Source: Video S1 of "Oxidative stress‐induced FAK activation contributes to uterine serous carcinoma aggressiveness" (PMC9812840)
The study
The authors compare tyrosine kinase activity in two types of endometrial tumour, then use cultured cells to test what FAK, FAK inhibitors (defactinib, PF-573228) and oxidative stress (H2O2) do to growth and migration.

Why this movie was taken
It is a control for single-cell tracking, listed with the movies of inhibitor-treated cells. ARK-1 cells, a human uterine serous carcinoma line, were seeded sparsely on a flat surface so that individual cells could be followed apart from effects on proliferation. The control receives no inhibitor (the text describes controls as DMSO-treated). One greyscale transmitted-light field, with no fluorescent marker. The methods give a 20x objective and one image every 20 min for 20 h; the file has 73 frames, which would be about 24 h at that interval, so exact timing is unsure. No clock or scale bar is visible in the frames shown. For tracking, the authors marked nucleus centres of cells that stayed in view and did not divide.

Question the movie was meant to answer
How do individual ARK-1 cells move, and how far and how fast, without inhibitor?

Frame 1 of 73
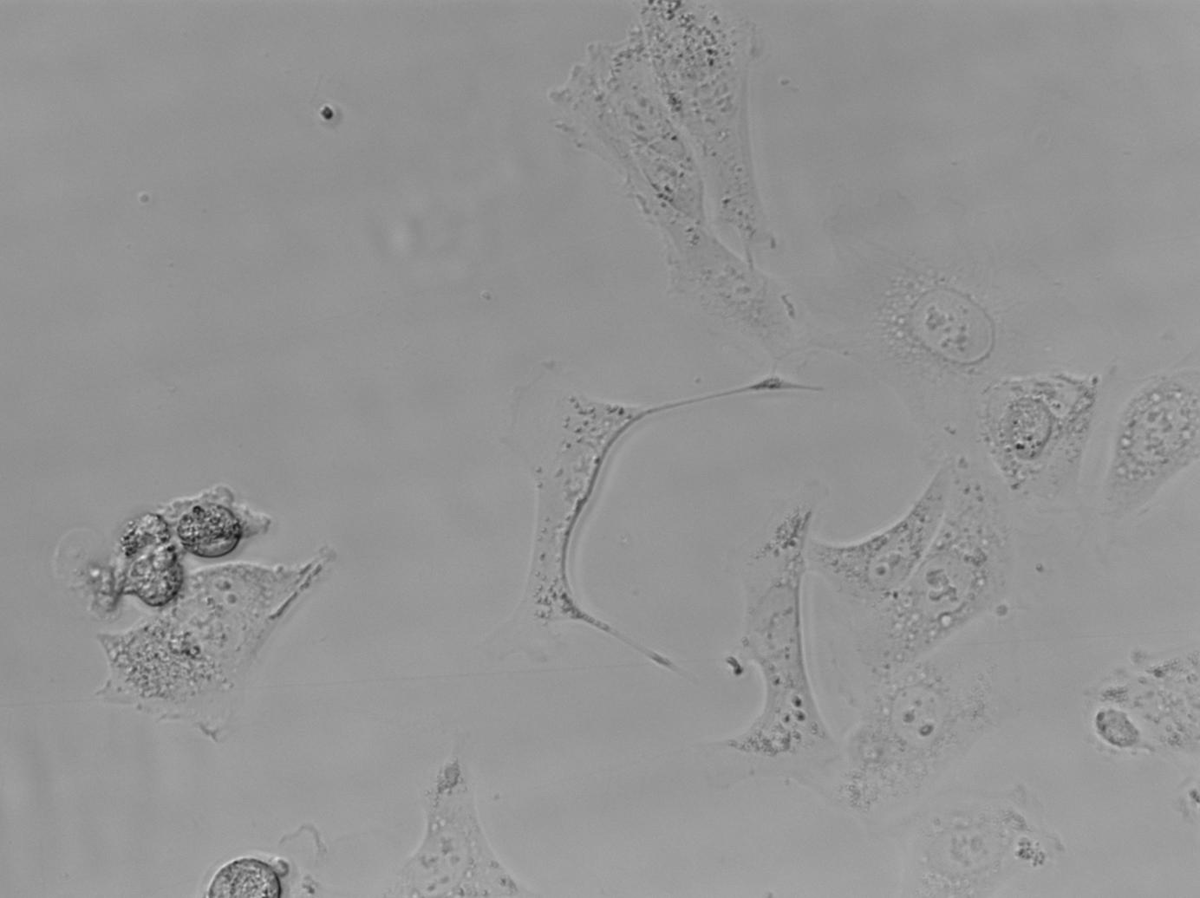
These ARK-1 serous carcinoma cells crawl on a flat substrate, each using its own actin cytoskeleton. In adherent cells generally, actin polymerisation pushes a thin lamella forward, integrin adhesions grip the surface, and myosin II contracts the body and pulls the rear free. FAK sits at those adhesions and helps them turn over, so blocking it could change speed or persistence; this uninhibited control sets the baseline.

The cells are already attached, and most are well spread, thin enough that nuclei with several nucleoli show through a vesicle-rich cytoplasm. Their shapes suggest varied states of adhesion and tension. The central cell bows into a crescent: its smooth concave edge runs between two long, tapered processes, as expected of a contractile edge slung between anchored ends, while a faint, flat lamella spreads on its opposite side. That makes it probably polarised away from the concavity, though one frame cannot show direction. Several neighbours touch or overlap, so not every cell is free of contact, while open substrate lies beyond them.

At the left, compact, granular, rounded cells sit against a spread cell, one with a ruffled skirt. They are less spread, but whether they are preparing to divide, dying or respreading cannot yet be told.

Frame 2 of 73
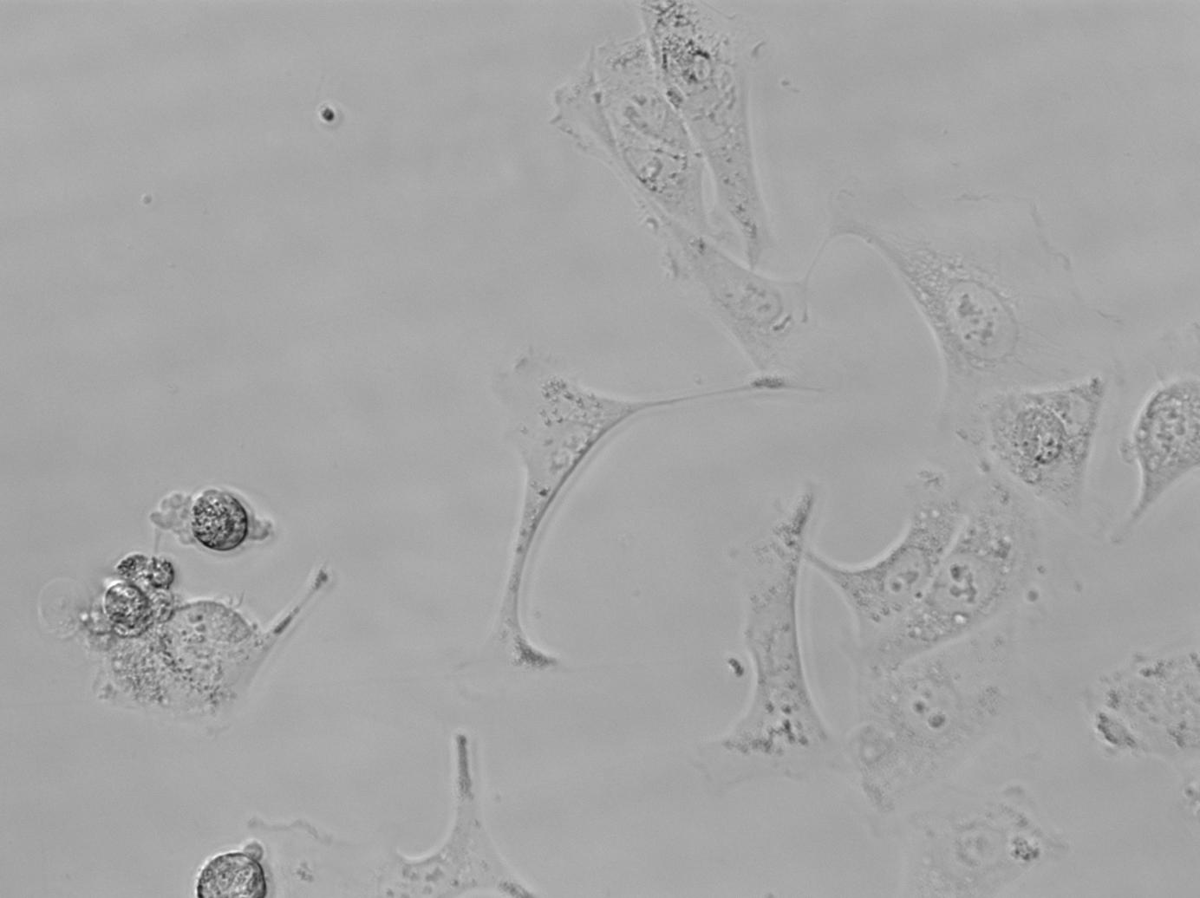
Over this single interval, roughly 20 min if the stated rate holds, several cells turn the polarity suggested by their shapes into movement. The central cell reels in its lower process, whose tip ends much nearer the body, while its upper process stays anchored. Its vesicle-rich cytoplasm shifts toward the ruffled lamella on the convex side, which has edged outward, supporting the front–rear axis proposed earlier. Adhesions at the lower end probably released or slid under myosin tension.

The pale cell at upper right polarises more strikingly: its margin facing the small cluster becomes a smooth concave rear, a thin strand still reaches toward its neighbour, and its nucleus moves with a broad lamella spreading on the far side. Recoil after loosening contact is one possible trigger.

At the left, one round cell separates from its companions but keeps a thin tether and lobed, bleb-like protrusions. The spread cell there draws in its margins and narrows one corner into a tail. The round cells' fate remains open.

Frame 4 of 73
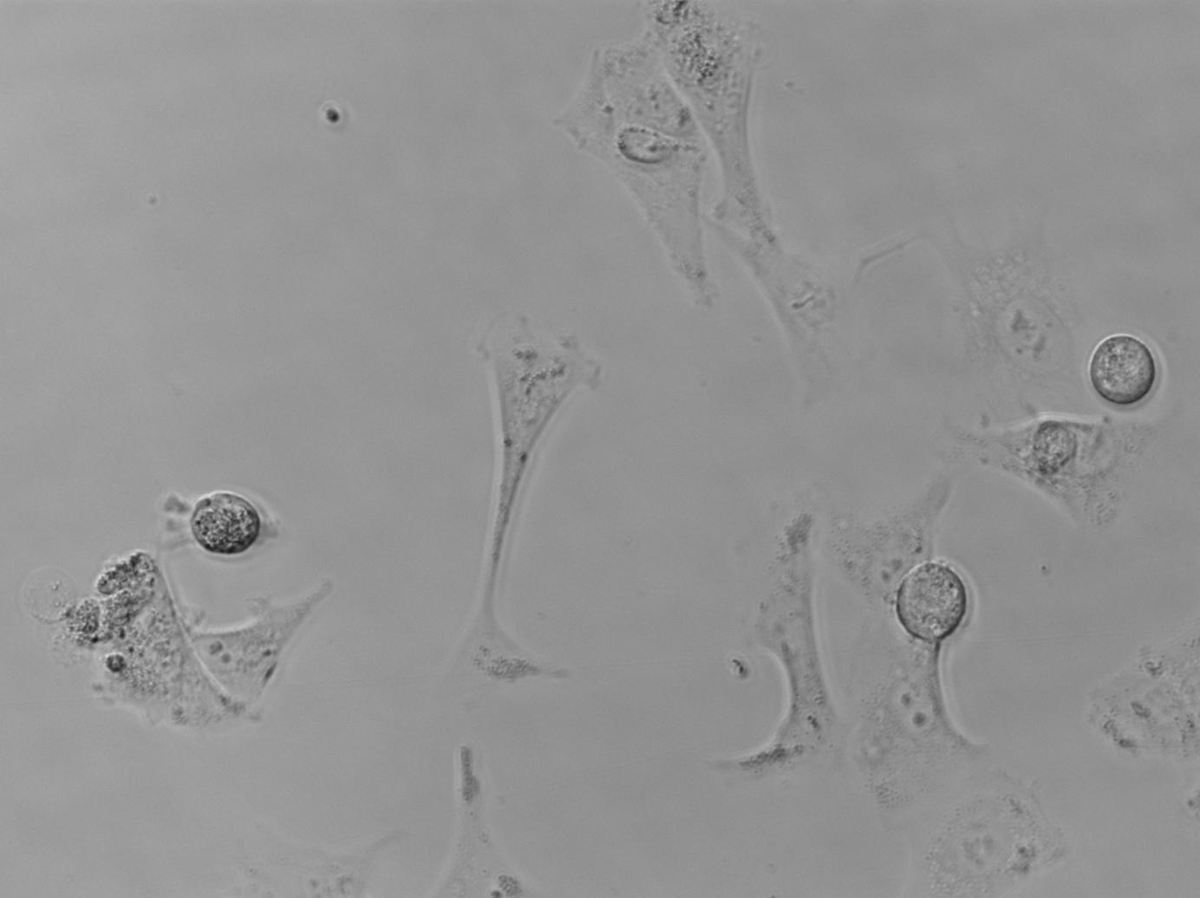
Two spread cells at the right have rounded into smooth spheres, one an interval before the other, most likely as they enter mitosis. In mitotic cells generally, CDK1 activity dismantles most adhesions while cortical myosin and osmotic pressure stiffen the cell into a ball. Division is not yet visible, but if they divide they would drop out of the tracking.

The central cell has lost its upper anchor: the long process snaps back into the body within one interval, briefly leaving a dark knob, and a broad ruffled lamella then fans out at that end. The lower process stays attached as a stretched tail, so the front–rear axis has swung onto the cell's long axis. Which adhesion yields appears to help set polarity.

At the left, the "spread cell" described earlier now looks like two cells meeting at a sharp seam, one smooth with visible nucleoli, the other granular. The separate round cell stays coarse and keeps its bleb-like lobes, unlike the smooth spheres, so its fate remains open.

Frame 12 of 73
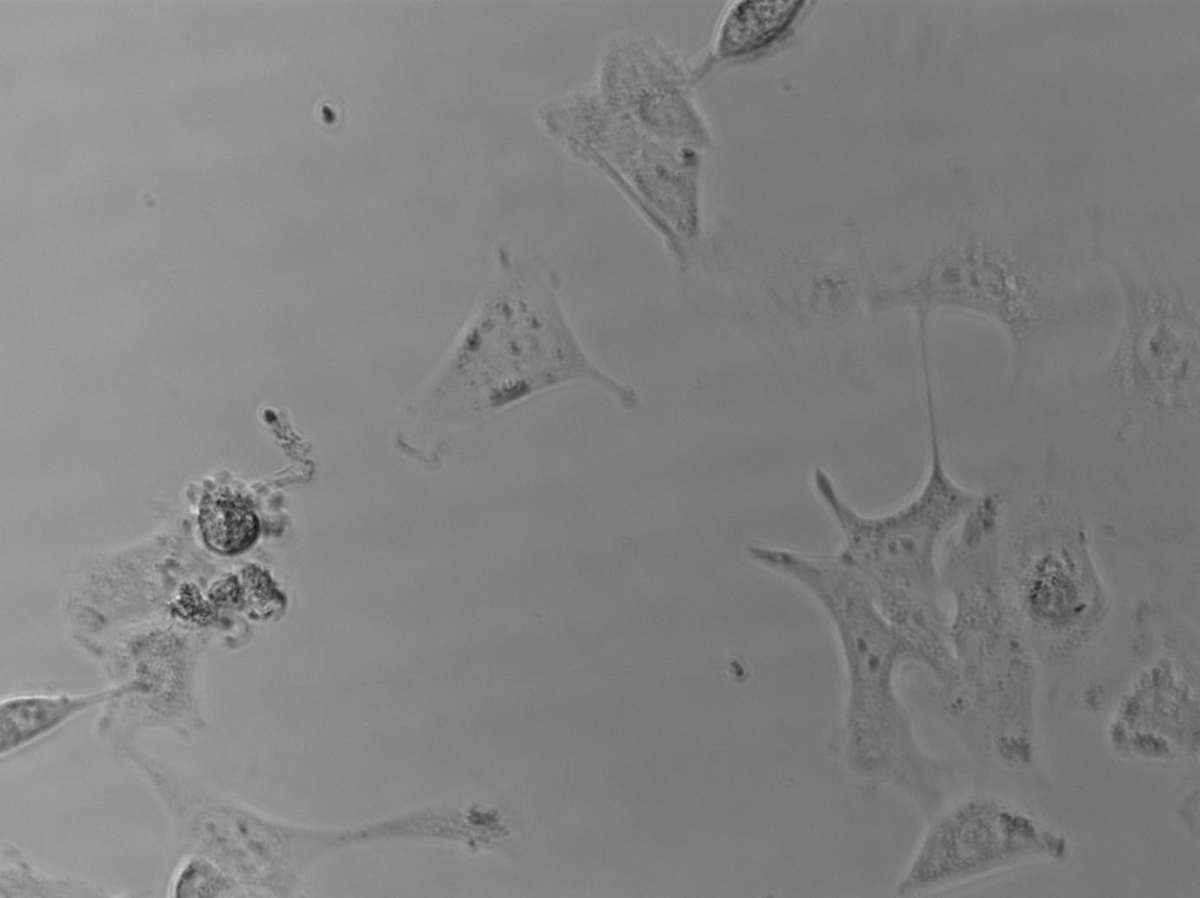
Mitosis takes three cells out of simple migration, confirming the earlier reading for both smooth spheres. The upper-right one is already a pair of daughters in the next frame; the lower-right one elongates then, becomes two touching bodies a frame later, and flattens among its neighbours. The granular cell at the top then rounds up and cleaves within a few frames, and one daughter probably becomes the spindle now leaving at the top edge.

The central cell holds its stretched tail for about six frames, then loses the lower anchor; the tail collapses into the body and a new lamella spreads toward the lower left, leaving a short tail opposite. Its front has turned again, so much of its shape change has yielded little net travel.

At the left, the smooth neighbour probably slips around the granular cell and escapes as a spindle on a thin tail. The coarse round cell never divides, keeps blebbing and extends a beaded strand, which favours dying over mitosis.

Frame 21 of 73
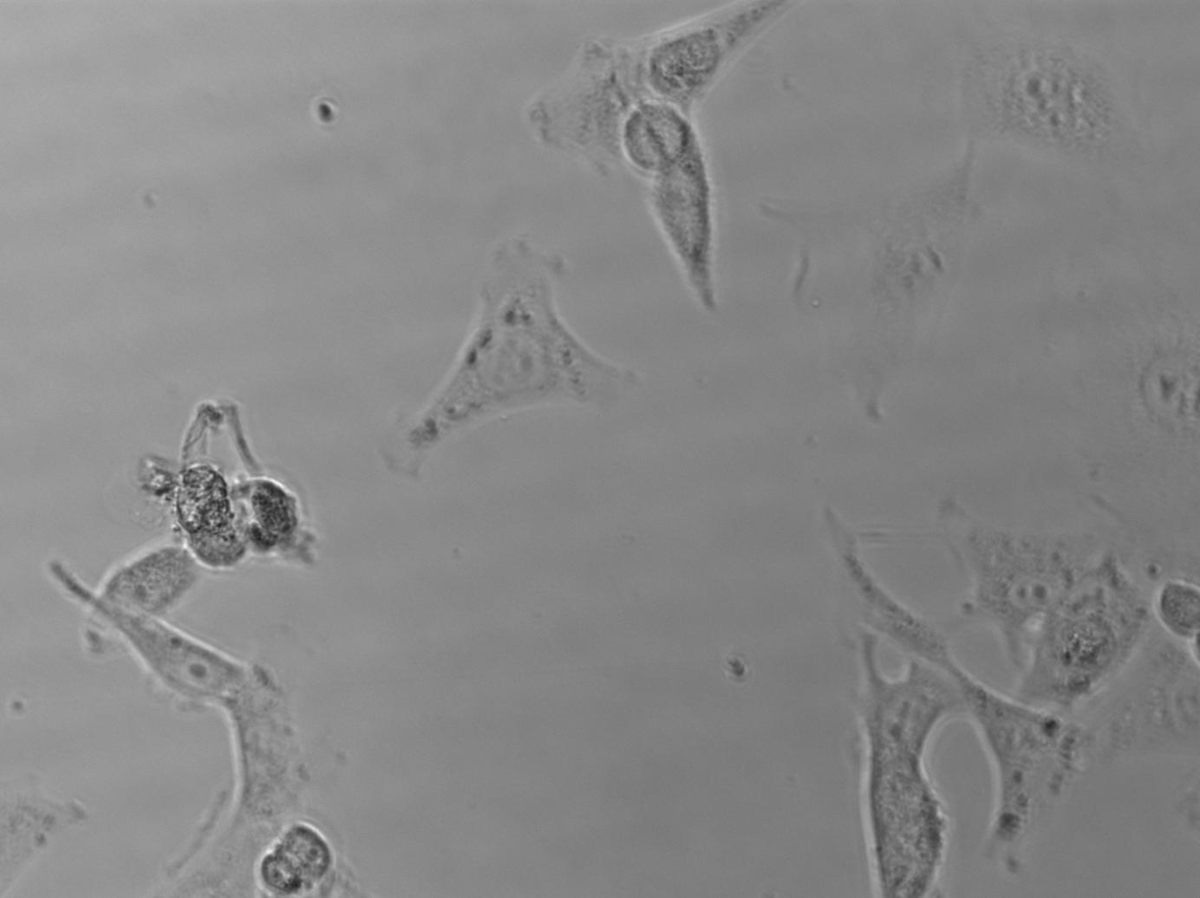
Repeated rounding interrupts crawling here, while the central cell spreads without going anywhere. Its three corners stay anchored around inward-bowed edges, so opposing traction probably nearly balances; its vesicles shift inside it, but the turn toward the lower left I described gives no sustained travel.

At the lower right, a wedge-shaped cell rounds into one sphere and cleaves into two equal bodies, which two frames later have become a single blebbing sphere of about their combined volume; it then respreads. That fits a cleavage furrow that regressed, probably leaving one cell with two nuclei, though a daughter slipping under a neighbour is not excluded. At the bottom left, a cell rounds into a sphere as a long process there disappears, then becomes a two-lobed pair about four frames later, consistent with division. In the top cluster, a flat cell rounds between its neighbours; a line across it may be a metaphase plate. The spindle at the top edge did not leave, but crawled back into contact.

The left spindle also turns back along its tail and wraps around the granular cell, so its escape did not last. The coarse debris gathers into a clump, perhaps pulled by adherent cells. The thin-walled balloon on one fragment has been there since the first frame, so that fragment was probably dead from the start.

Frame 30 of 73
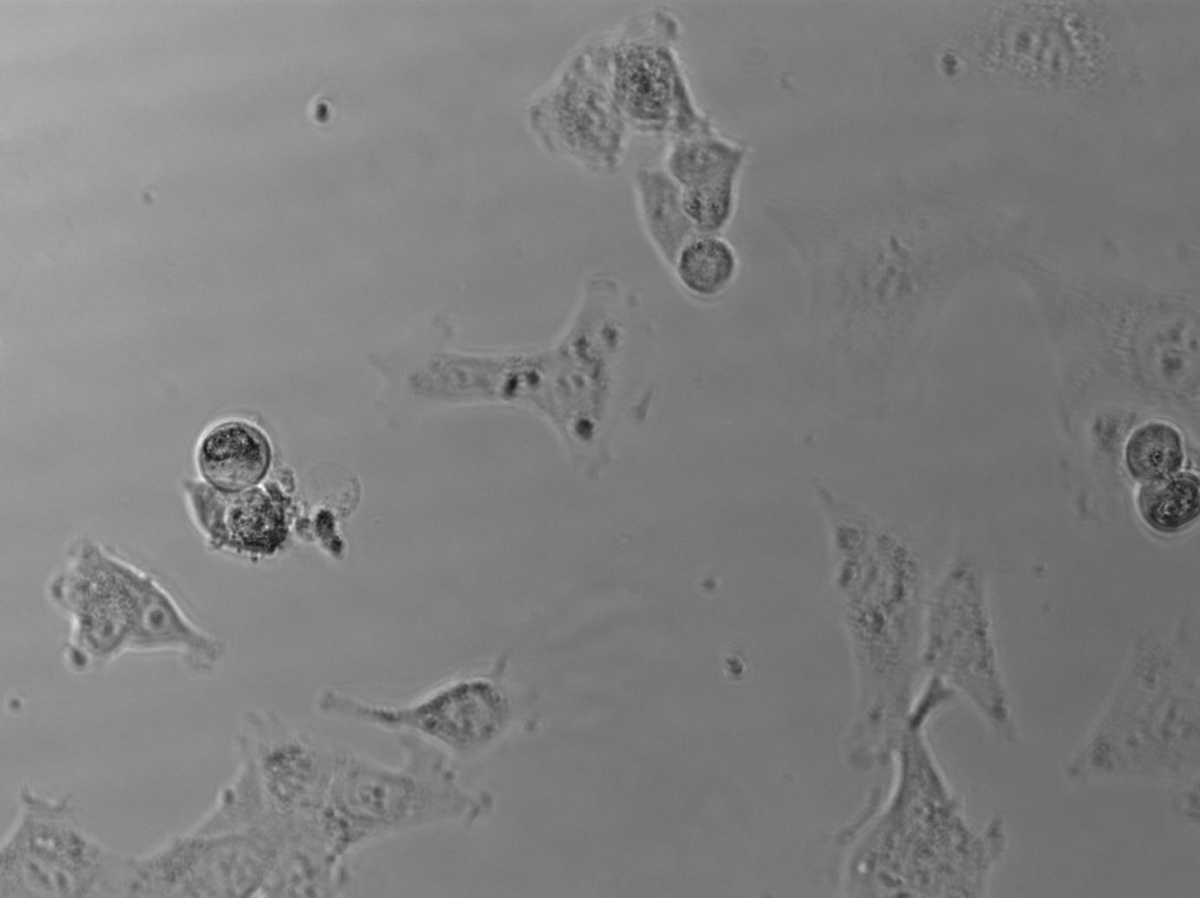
Division now dominates this field, and the central cell is part of it: it pulls in all three anchored corners, rounds up and cleaves into two lobes within about three frames. It then respreads as one continuous outline, so two overlapping daughters or a failed separation both remain possible. Either way, it drops out of migration tracking. The metaphase plate suggested in the top cluster is confirmed by two daughters. At the lower right, a sphere held by a thin strand cleaves, and its daughters flatten within a few frames; another cell divides at the right edge.

Not all rounding is mitosis: near the left edge, a cell rounds while keeping a nucleolus, which mitosis normally disperses, then respreads.

Real travel comes in a jump. Below it, a spindle lets go of its rear, leaving fragments, and its body lurches toward its long process, then slows and regrows a tail.

The coarse clump rolls its balloon to the other side and forms a smooth sphere, so it probably includes at least one living cell, weakening my death-only reading.

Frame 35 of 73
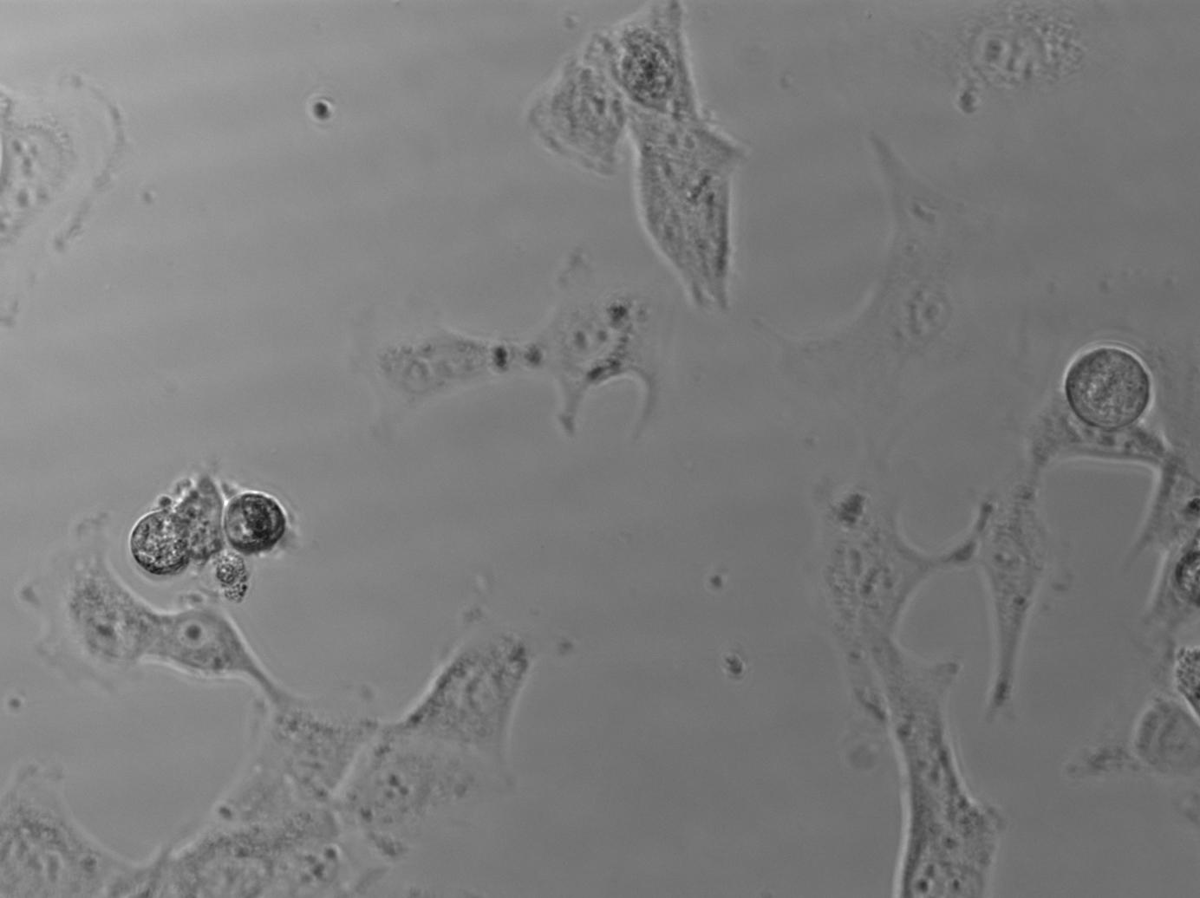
The central cell's daughters are now pulling apart, so the failed separation I left open looks unlikely. Their broad junction narrows to a thin bridge, probably the last cytoplasmic link, stretched by opposing traction. The two dark knobs at it resemble dense granules the mother carried before dividing, so they do not mark a midbody. The right daughter also bows its lower edge between two anchored tails.

Contact is shaping movement as well. The left pair elongates together, and its leading process reaches the lower group by the end. The spindle I called a traveller retracts its tail, pushes a process out on the opposite side, then withdraws it and joins the same group, with little net displacement. Clearer migration comes from a newcomer at the left edge, advancing behind a broad, ruffled lamella.

A spread cell near the right edge rounds within one interval and stays spherical, probably entering mitosis, while the top cluster's sphere reflattens. The coarse clump tumbles, carrying its balloon in and out of view, and its sphere gives way to several rounded bodies; overlap cannot distinguish division from rearrangement.

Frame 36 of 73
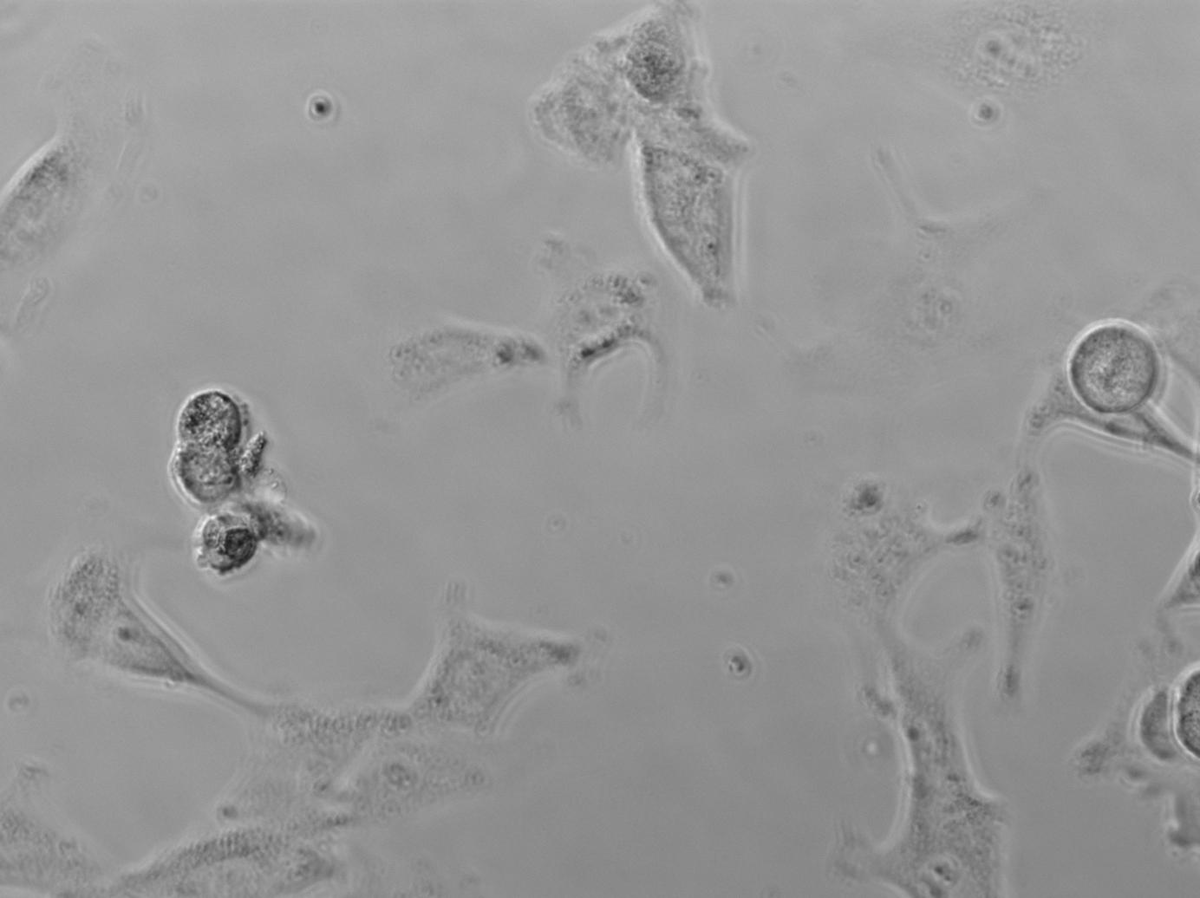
Many cells change shape at once over this interval, while debris stuck to the substrate barely shifts, so they have remodelled rather than the field moving. Lighting and focus also change, possibly marking a longer pause, so this step is a poor basis for speed.

The newcomer at the left edge brings its rear into view as a smooth, inward-bowed margin behind its thin lamella, the shape expected of a contracting back, which supports real travel. The left pair draws in its broad lamella and pulls its process to the lower group taut, while a cell in that group sends ruffle-tipped processes toward open substrate.

The central daughters' link is drawn out almost to nothing: the left one's tapered end, still holding the two dark granules, stops at or just short of its sister's margin. Defocus could hide a last thin strand, so a final break cannot be called yet.

The coarse clump swings round and shifts as a unit away from the left pair, suggesting weak attachment and passive movement. The sphere near the right edge has not cleaved.

